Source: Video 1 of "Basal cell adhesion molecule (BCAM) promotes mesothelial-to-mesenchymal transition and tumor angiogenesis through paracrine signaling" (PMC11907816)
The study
The authors ask how basal cell adhesion molecule (BCAM), made by ovarian cancer cells, affects the mesothelial cells that line the peritoneum. They use human OVCAR-8 ovarian cancer cells with altered BCAM levels and primary human peritoneal mesothelial cells (HPMCs) from patient omentum.

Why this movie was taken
It is the vector control (no ectopic BCAM), to be compared with Video 2 (BCAM1-2, BCAM-overexpressing). A tumor cell spheroid (CellTracker Red) was added to a monolayer of HPMCs (CellTracker Green) and filmed live. The file label says pcDNA6, but the figure legend names clone pcDNA-3, so the exact control clone is unsure. Three stacked panels show the same field as a 3D rendering in a gridded box: top, both channels; middle, green only; bottom, red only. The paper's stills are from 0 and 48 h after spheroid addition; frame interval, the movie's exact time span and scale are not given.

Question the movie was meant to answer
How do the mesothelial cells and the control spheroid behave over time, at and around the site where they meet?

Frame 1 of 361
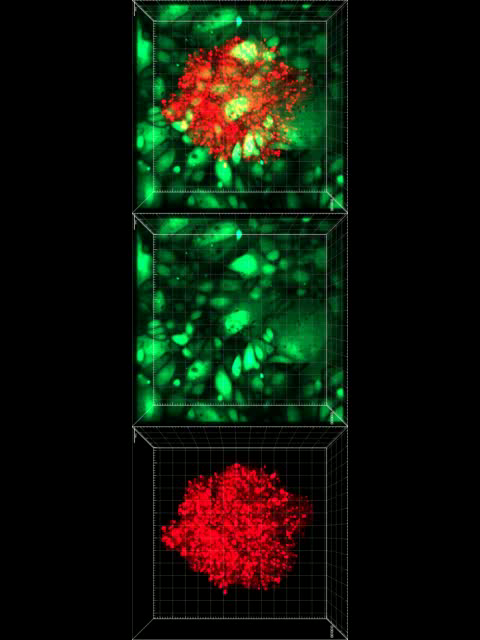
The peritoneum is lined by a single layer of mesothelial cells, which adhere to each other and to the matrix beneath, shielding that matrix from tumor cells shed into the abdominal fluid. Ovarian cancer cells often travel as spheroids, and in other mesothelial clearance assays attached spheroids pull and push the lining cells aside to reach the matrix. BCAM is an adhesion receptor for laminin α5; this vector control shows how OVCAR-8 cells without added BCAM behave on primary HPMCs. CellTracker dyes fill the cytoplasm of living cells, so they report each population's position and shape but not adhesion or signaling directly.

At the start, the OVCAR-8 cells are still held together as one cohesive, roughly round mass with a knobbly edge and few separate cells around it. The HPMCs range from broad and spread to spindle-shaped or small and rounded, and their dye load varies, so dark patches between them need not be bare. Labelled HPMCs remain across the spheroid's footprint, so no clearance hole has opened. Their overlap with tumor signal probably reflects cells stacked in depth in this rendering, and does not show mixing or invasion. Whether the spheroid has already formed firm adhesions cannot be told from one frame.

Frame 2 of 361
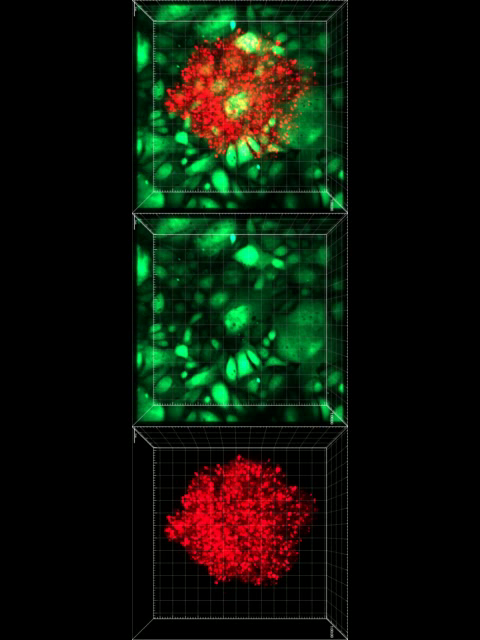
Within the first hour on the movie's clock, HPMCs on two opposite sides of the spheroid move apart, away from its centre. Along one lower flank several shift outward together, including cells well beyond the tumor edge. One that was partly overlapped by tumor cells now lies clear of it, and a broad neighbour draws out into a spindle. At the opposite margin the bright HPMC also moves outward, by about an eighth of the spheroid's radius, and the spheroid shifts about a tenth of its radius the same way. Broad HPMCs beyond that margin and the large flanking cell barely move, which argues against stage drift.

The coordinated step may reflect HPMCs pulling on one another through shared contacts, or pushing by a spheroid that is not yet firmly anchored. Spontaneous HPMC migration could look the same, and the dyes do not report force.

The OVCAR-8 cells still hold together as one cohesive mass, with no spreading onto the monolayer. The large HPMC beneath the centre stays in place and rounds slightly. Labelled HPMCs persist across the footprint, so this is local rearrangement rather than clearance.

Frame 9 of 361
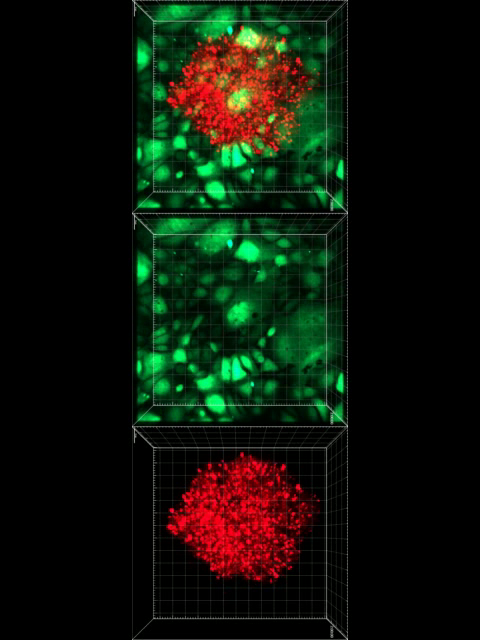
By 2 h, the HPMCs around the spheroid keep remodelling and moving outward while the OVCAR-8 mass stays cohesive and rounds up slightly. The three bright neighbours at its lower edge move farther out and overlap the tumor cells less, while the tumor margin there draws back a little; the bright HPMC at the opposite margin also moves farther out. The spheroid has probably tightened through cell–cell adhesion and cortical contractility, though rolling or settling on the monolayer could look similar.

The spindle-shaped HPMC just beyond the lower edge has shortened into a compact body, so its earlier elongation was reversible. The large oval cell next to it has rounded and shifted outward again. Both shape changes fit contractile cycles of motile HPMCs, without needing sustained pulling by tumor cells.

The central HPMC shifts slightly in the same direction as the spheroid's lower margin, which may reflect mechanical coupling but does not prove adhesion. HPMCs still lie across the footprint, and no clearance hole or tumor spreading is visible.

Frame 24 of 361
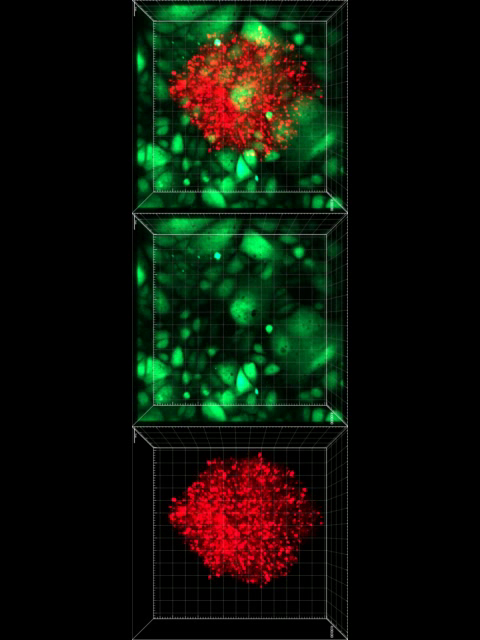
By 4 h, the HPMCs along the spheroid's lower edge are breaking up their side-by-side arrangement, each changing shape separately as the group moves outward. Of the three bright neighbours, the middle one narrows into a wedge, one flanking cell spreads and dims, and the other rounds up against the tumor margin. Dimming with spreading fits a flattening cell whose dye lies in a thinner layer, rather than dye loss or death. The divergent shapes suggest individual cycles of contraction and respreading on top of the shared drift, probably with changing tension at HPMC contacts.

The central HPMC beneath the spheroid now broadens, reversing its earlier compaction, and the bright HPMC at the upper edge spreads as it moves farther out. Cells under and touching the tumor mass can therefore still extend.

The OVCAR-8 mass keeps nearly the same outline, and its cells have not spread over the monolayer. The weakly labelled share of the footprint grows from about one fifth to one third while the surrounding layer changes little, so HPMC cytoplasm is thinning or leaving beneath the spheroid, though no bounded hole has formed.

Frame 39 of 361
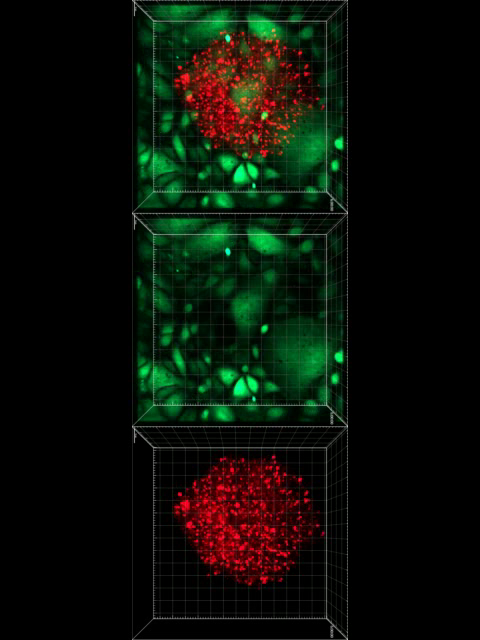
By 6 h, the HPMCs around the spheroid continue their own cycles of spreading and contraction while drifting outward. Below it, the broad flanking cell becomes compact and brighter again, rejoining its two neighbours in a tight fan, so their earlier separation was temporary. The neighbour touching the tumor margin withdraws outward, leaving a small rounded body at the edge, either a detached fragment or another cell. Farther out on the lower flank, an oval HPMC lengthens into a spindle, while the large HPMC on the opposite flank flattens, broadens and shifts away from the spheroid.

The OVCAR-8 spheroid keeps nearly the same outline. Its bright cells or fragments look more separated, but both dyes also dim, so bleaching or imaging depth could explain this without loosened adhesion.

The central HPMC is fainter but still present. About half of the footprint is now weakly labelled, against about a fifth of the layer outside, and average HPMC signal beneath the spheroid has fallen to roughly 0.6 of that outside. Bleaching alone would lower both together, so labelled HPMC material is probably thinning or leaving here, although no sharply bounded hole has opened.

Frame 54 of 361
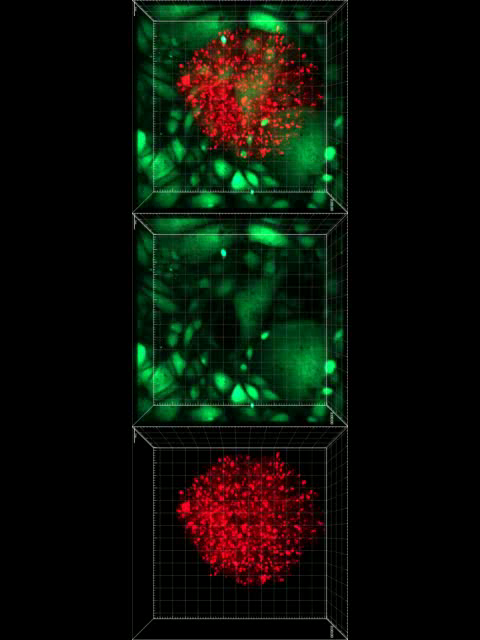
By 8 h, the HPMC beneath the centre of the spheroid is polarizing. Its broad body stretches step by step into a kite shape, with one end reaching toward the upper margin and the other tapering toward the lower one. A stationary adherent cell could do this by extending actin-driven protrusions, but traction from the overlying OVCAR-8 cells could also draw it out. Either way, it still spans the footprint and is not being expelled.

HPMCs outside the footprint change shape in different ways but mostly move outward. The bright cell at the upper edge becomes narrower and brighter as it moves away, the large flanking cell pulls in its outline, and the fan at the lower edge moves slightly outward. The small rounded body stays at the tumor margin while the fan moves away, suggesting it is held there.

The OVCAR-8 mass keeps its outline, and its dye recovers part of its lost brightness, so some of the earlier dimming was not permanent bleaching. Weakly labelled areas on both sides of the central cell fill about half of the footprint and now form a broad gap in the labelled HPMC layer. This could be the start of clearance, or HPMCs spread too thin to see.

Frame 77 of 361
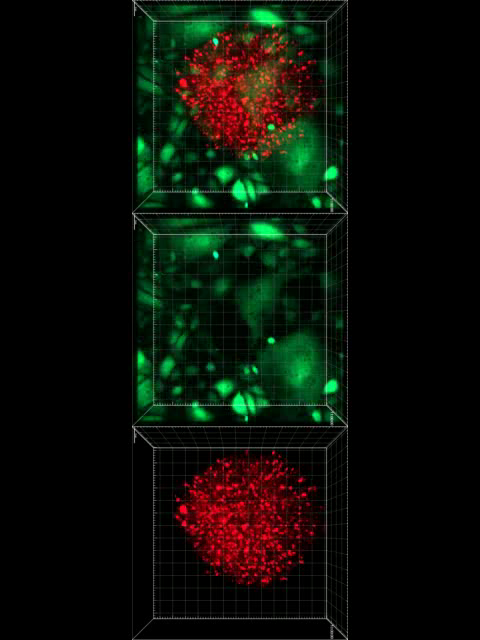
By 11 h, HPMCs beside the spheroid are contracting or pulling away while the OVCAR-8 mass stays put, so labelled cells are lost from its margin as well as from the footprint. The large flanking HPMC draws in its spread edge and becomes a brighter, more compact body, consistent with dye concentrating in a thicker cell as actomyosin contracts. On the opposite lower flank, broad HPMCs withdraw outward and a pointed neighbour becomes oval, leaving weakly labelled space that may still hold thin or dim cells.

The fan moves farther out and loosens on one side. One member rounds up apart, while the wedge and its narrow partner lengthen side by side, so contact changes are selective.

A small bright body from under the spheroid moves outward and joins the one at the lower margin. These could be rounded HPMCs or fragments displaced from below. The central HPMC loses its sharp kite outline as its lower tip fades, so its polarization was at least partly transient. Over half of the footprint is weakly labelled, about twice the share outside, yet the OVCAR-8 cells do not spread into the gap.

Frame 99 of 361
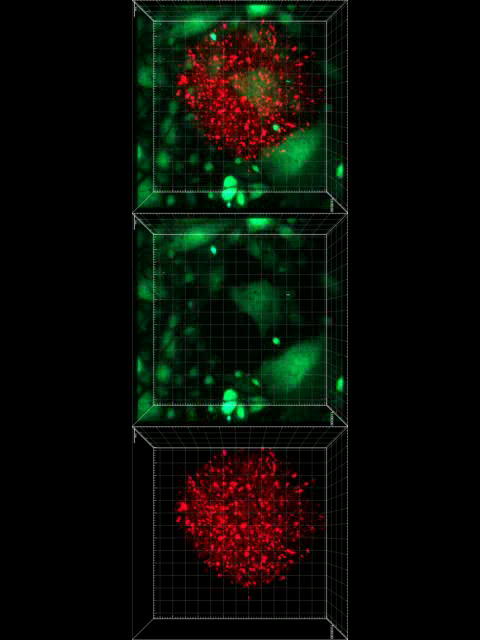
By 14 h, HPMCs on every side of the spheroid lie farther out than at the start, while individual cells keep remaking contacts and polarity. Net outward motion is greatest along the lower edge, about half a spheroid radius, and the bright HPMC of the upper edge has travelled slightly more than that, almost out of view. Cells farther away moved outward as much as those near the tumor, so their own migration could contribute.

The fan member that had rounded up apart drifts back and then, late in the interval, presses against the wedge cell while the wedge and its narrow partner shorten, so that separation was reversible. The large flanking HPMC narrows from a broad sheet into a slanted wedge with one end at the tumor margin, probably by extending along one axis while contracting across it. The central HPMC regains a clear outline and a tapered lower tip, so last note's loss of polarity was brief.

One small rounded HPMC body leaves the lower tumor margin with a tumor-dye speck beside it. The speck may be a shed fragment or a cell, and the pairing hints at adhesion without proving it. The OVCAR-8 mass stays cohesive over a footprint that is now about 70% weakly labelled, with the central HPMC standing in the gap.

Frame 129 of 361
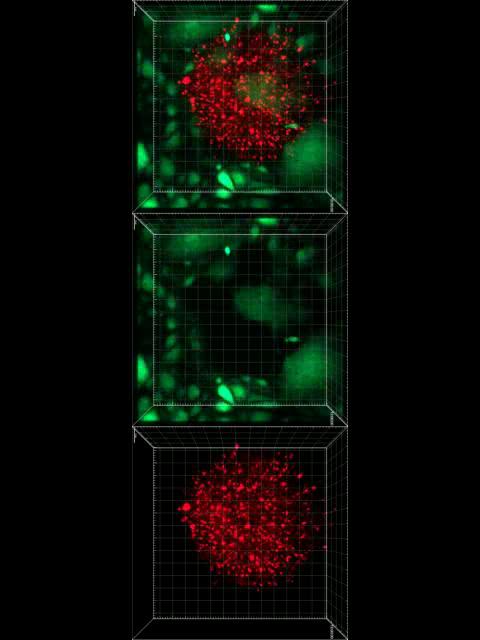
By 18 h, the HPMCs keep exchanging shapes and contacts around a cohesive OVCAR-8 mass. The fan first packs tightly and pivots, then the wedge cell lengthens while one partner dims and the other partly separates. Beside it, an oval HPMC draws out into a thin spindle pointing away from the fan, probably by protruding along one axis.

The large flanking HPMC loses its slanted wedge and becomes a broader, rounder, dimmer body lying slightly farther out. This fits relaxation and respreading after its earlier contraction, though focus may contribute to the dimming. The central HPMC withdraws its lower tip again and extends toward the flanking cell, so its polarity has turned.

The small rounded body between these two cells stretches and overlaps tumor dye, which could mean contact with OVCAR-8 cells or only stacking in depth. One upper corner of the spheroid draws in slightly, and the bright body there moves inward. Weakly labelled space widens where the central tip lay and now takes up about three quarters of the footprint, where average HPMC signal has fallen to about 0.4 of that outside. HPMCs outline this gap on several sides, which fits partial clearance beneath the spheroid.

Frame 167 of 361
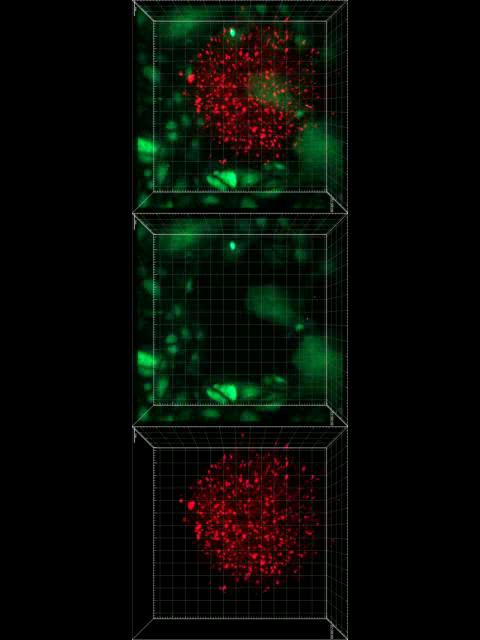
By 23 h, the HPMC beneath the spheroid is probably migrating within the footprint, not just changing shape. Its trailing side withdraws steadily while its leading end narrows toward the flanking HPMC, and the small body between them rounds up beside that tip. The spheroid's far margin shifts slightly the same way, so tumor traction could contribute. The weakly labelled area behind the cell enlarges, but the contrast between footprint and surrounding layer no longer deepens. The early loss of labelled HPMCs has therefore levelled off, leaving about four fifths of the footprint weakly labelled. Partial clearance fits; thin HPMCs could look similar.

Outside, HPMCs are no longer retreating together. The lower partner slides up beside the shortening wedge cell into a tight pair, while their neighbour stretches along the tumor margin. The bright HPMC at the far side reorients and extends toward the spheroid. The flanking HPMC contracts, then respreads and dims.

A small tumor-dye cluster lingers just beyond the lower margin near the wedge cell without spreading, and the OVCAR-8 mass stays largely cohesive.

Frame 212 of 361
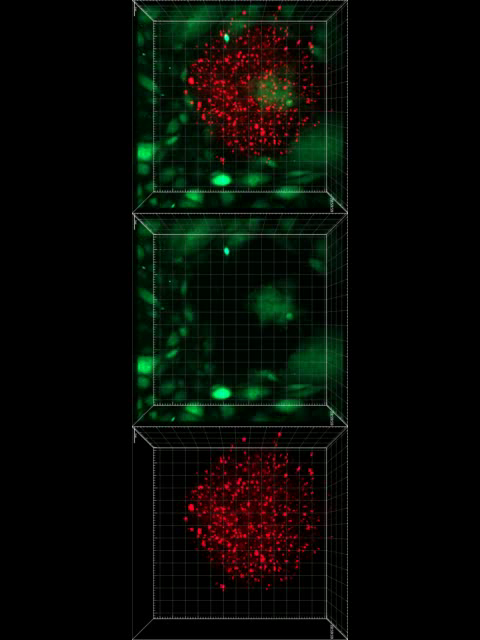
The HPMC beneath the spheroid stops advancing and contracts. Its tip toward the flanking HPMC withdraws late in the interval, leaving a shorter, irregular body. The small body beside that tip comes back with it until it lies against the cell's edge, so the two are probably attached. Extension toward the flanking cell was therefore transient, which weakens the earlier case for sustained migration. The weakly labelled footprint grows at this end too, through contraction of this cell rather than a visible tumor front pushing it aside, though traction from above remains possible.

At the lower edge, the tight pair breaks. The partner pivots out and slides away, while the wedge cell stays and rounds into a bright oval, as expected if losing a contact let its cortex contract. Dye concentrated in a thicker body explains the brightening. Rounding before division or death could look alike, but neither outcome is visible. The flanking HPMC spreads and dims.

The OVCAR-8 mass remains largely in place; a few dye-positive specks separate at its upper margin, while the lower cluster does not spread.

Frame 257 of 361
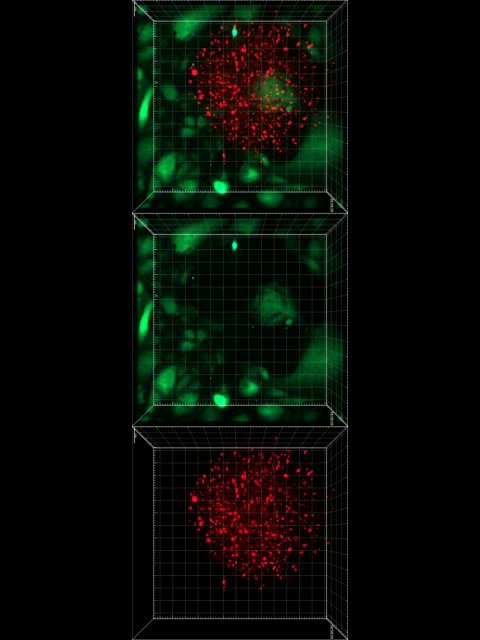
HPMCs on the lower flank are now moving toward the spheroid while others move away, so the monolayer is still redistributing rather than retreating as a ring. A bright, blocky HPMC from the outer side moves inward and spreads into a dimmer leaf shape, probably by protruding and re-adhering. Nearby, smaller HPMCs gather into a loose cluster just outside the tumor margin, and a bright spindle-shaped HPMC appears farther out.

The wedge cell does not divide or die visibly; it shifts slightly outward and stays compact. The partner that slid away from it spreads and dims farther out, while the neighbour on its other side shortens and rounds up. Along the opposite flank, the large HPMC shows a sharper, concave edge facing the spheroid, perhaps from tension along that border.

The central HPMC holds its position, with the small body still at its edge, and the weakly labelled zone around it persists without refilling. The OVCAR-8 mass shifts slightly away from the lower edge and draws in on that side, so its cells are not advancing onto the exposed-looking area. The lower tumor-dye cluster narrows but stays put, suggesting it is anchored.

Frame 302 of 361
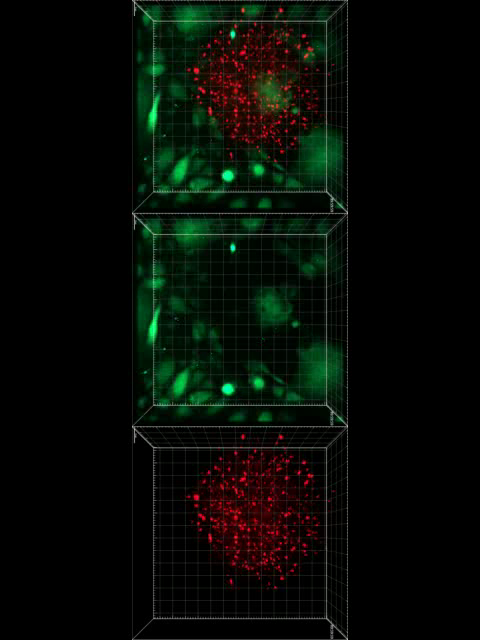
HPMCs along the lower and outer flanks are now edging toward the spheroid, so outward displacement is not continuing on this side of the control OVCAR-8 mass. The small loose cluster reaches the tumor margin and dims; one member lengthens along the edge and overlaps tumor dye, suggesting contact, though stacking in depth could look the same. The bright outer spindle also moves inward, while the leaf-shaped HPMC narrows and elongates, probably by polarizing.

The wedge cell reverses its outward shift, briefly holds a thin tail toward the spheroid, then draws it in and becomes nearly spherical, as the neighbour that rounded up beside it stays compact. Strong cortical contraction with weakened substrate adhesion fits, but mitotic rounding or early death remains possible; no division or fragmentation is visible.

The flanking HPMC loses its concave border as its long lower edge withdraws. The central HPMC stays put but dims, and the small body separates from its edge, weakening the case for firm attachment. The surrounding weakly labelled zone persists. A few tumor specks move beyond the upper margin, without broad spreading.

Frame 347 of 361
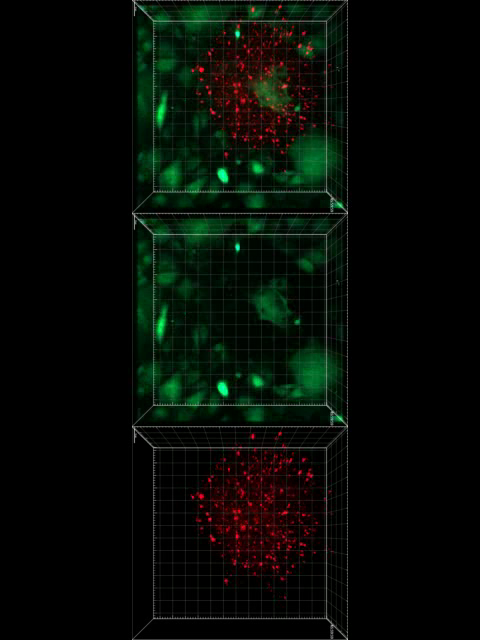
The HPMC that had rounded into a sphere is re-polarizing, which makes mitotic rounding unlikely and argues against completed death. It lengthens into a bright oval and stays compact, while a small dye-filled knob appears on the side facing the spheroid, linked by a thin neck, then dims and separates. A retracting protrusion or shed cytoplasm fits better than division, since the knob is far smaller than a daughter cell.

HPMCs approaching the tumor edge gain little ground. The one lying along it shortens into a dim, rounder body as the spheroid's lower margin draws back, so their overlap was transient. The leaf-shaped HPMC respreads and dims, while the outer spindle continues inward.

The central HPMC becomes more angular and extends a tail to the small body again, so it remains adherent and active within the persistently weakly labelled footprint. The OVCAR-8 mass looks sparser and dimmer, possibly from bleaching or depth. A few specks lie farther beyond its lower edge, but it does not spread broadly.

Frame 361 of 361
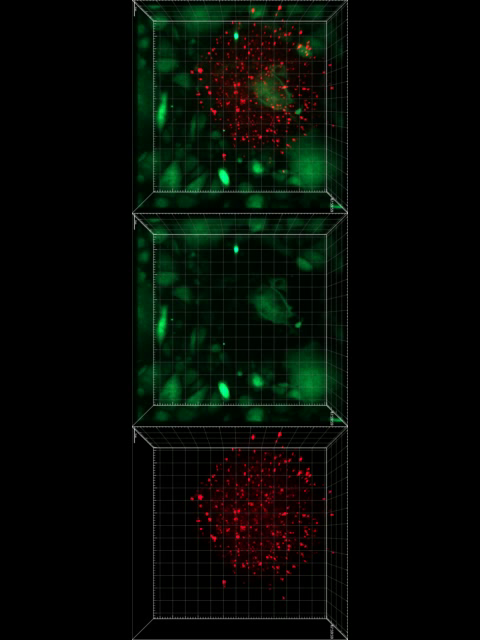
One hour later, at 48 h, the HPMC beneath the spheroid is still adherent. It keeps the thin, brighter rim toward the flanking HPMC and the small loop at its upper end, probably a folded or thickened edge under tension, while its angular outline softens slightly. The small body beside its tail moves slightly outward and lengthens, as if still tethered.

Elsewhere little changes. The re-polarized wedge cell stays a compact oval, with the detached knob lingering as a faint, separate body, which supports shed cytoplasm over division. The OVCAR-8 mass neither advances nor retracts, and its outlying specks stay put.

Over the whole movie, the control spheroid has not spread broadly, yet HPMCs around it moved outward on all sides during the first 14 to 18 h, unevenly, before this stopped and partly reversed on one flank. HPMC signal within its footprint fell from about 1.3 to 0.4 times that outside over the same period and never recovered, leaving mainly this central cell. Bleaching would affect both regions, so partial clearance beneath the control spheroid is likely, though very thin cells or a focus change could add to the loss. Any BCAM effect needs comparison with Video 2.

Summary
The HPMCs form a motile layer whose cells contract, respread and exchange contacts, while the OVCAR-8 cells hold together as a spheroid that could pull on or displace them. The movie's clock shows 49 hourly time points from 0 to 48 h.

At 0 h (frame 1), labelled HPMCs lie across the footprint of a dense spheroid. Over the next hours, HPMCs at its opposite margins move outward and those beneath it fade or leave. By 6 h (frame 39) half of the footprint is weakly labelled, the lower-edge cells form a fan, and the central HPMC has broadened. By 14 h (frame 99) HPMCs have moved outward on every side, and a wide gap surrounds the central cell. That cell leans toward the flanking HPMC by 23 h (frame 167), then contracts by 29 h (frame 212).

From 35 to 41 h (frames 257 to 302), some outer HPMCs move back toward the tumor. The wedge cell rounds by 41 h and elongates again by 47 h. At 48 h, the central HPMC remains attached and active. The tumor mass keeps a similar extent but is sparser and dimmer, with a few outlying specks.

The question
The movie answers much of this. Around the control spheroid, HPMCs move outward for about 14 to 18 h, by roughly half a spheroid radius below it and less elsewhere, then stop, and one flank returns (frames 1, 99, 129 and 302). Beneath it, HPMC signal falls from 1.3 to about 0.4 times the signal outside by 18 h, then stays flat (frames 1, 39, 129 and 361). Bleaching would lower both regions, and the tumor mass does not thicken visibly, so partial clearance is the likeliest reading; thinning or focus could contribute. In other work, OVCAR-8 spheroids clear mesothelial layers over hours (PMC8337086). The cause is not shown: cells farther away move outward as much as those nearby, and there is no tumor-free field. In Video 2 the footprint empties almost completely and most HPMCs outside it are also lost by 48 h, so the control clears less completely. This agrees with earlier work in which BCAM-overexpressing clones opened gaps in contrast to controls (PMC9842900), but each video shows only one spheroid.

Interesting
1. The central HPMC and the spheroid end up displaced in the same general direction, by about a half and a third of a spheroid radius, while the wedge cell moves the opposite way (frames 1, 167 and 361). This could mean adhesive coupling, with either population pulling. Confidence in the displacement is high, in coupling low. Traction-force imaging with integrin or laminin α5 blockade would test it.

2. Tumor dye changes from nearly continuous to scattered puncta over faint haze (frames 1, 39 and 361). Dye could be sequestered in vesicles, diluted by division, bleached, or left in dying cells and fragments. The change is clear, its cause unknown. A stable nuclear reporter, a death dye and unexposed controls would separate these.

3. The wedge HPMC draws in a thin tail as it rounds, re-elongates and releases a small knob (frames 257 to 361), suggesting reversible cortical contraction with shed cytoplasm. Confidence is moderate; a retracting protrusion or a separate fragment is possible. High-resolution membrane, nuclear and myosin imaging, with and without ROCK inhibition, would test this.

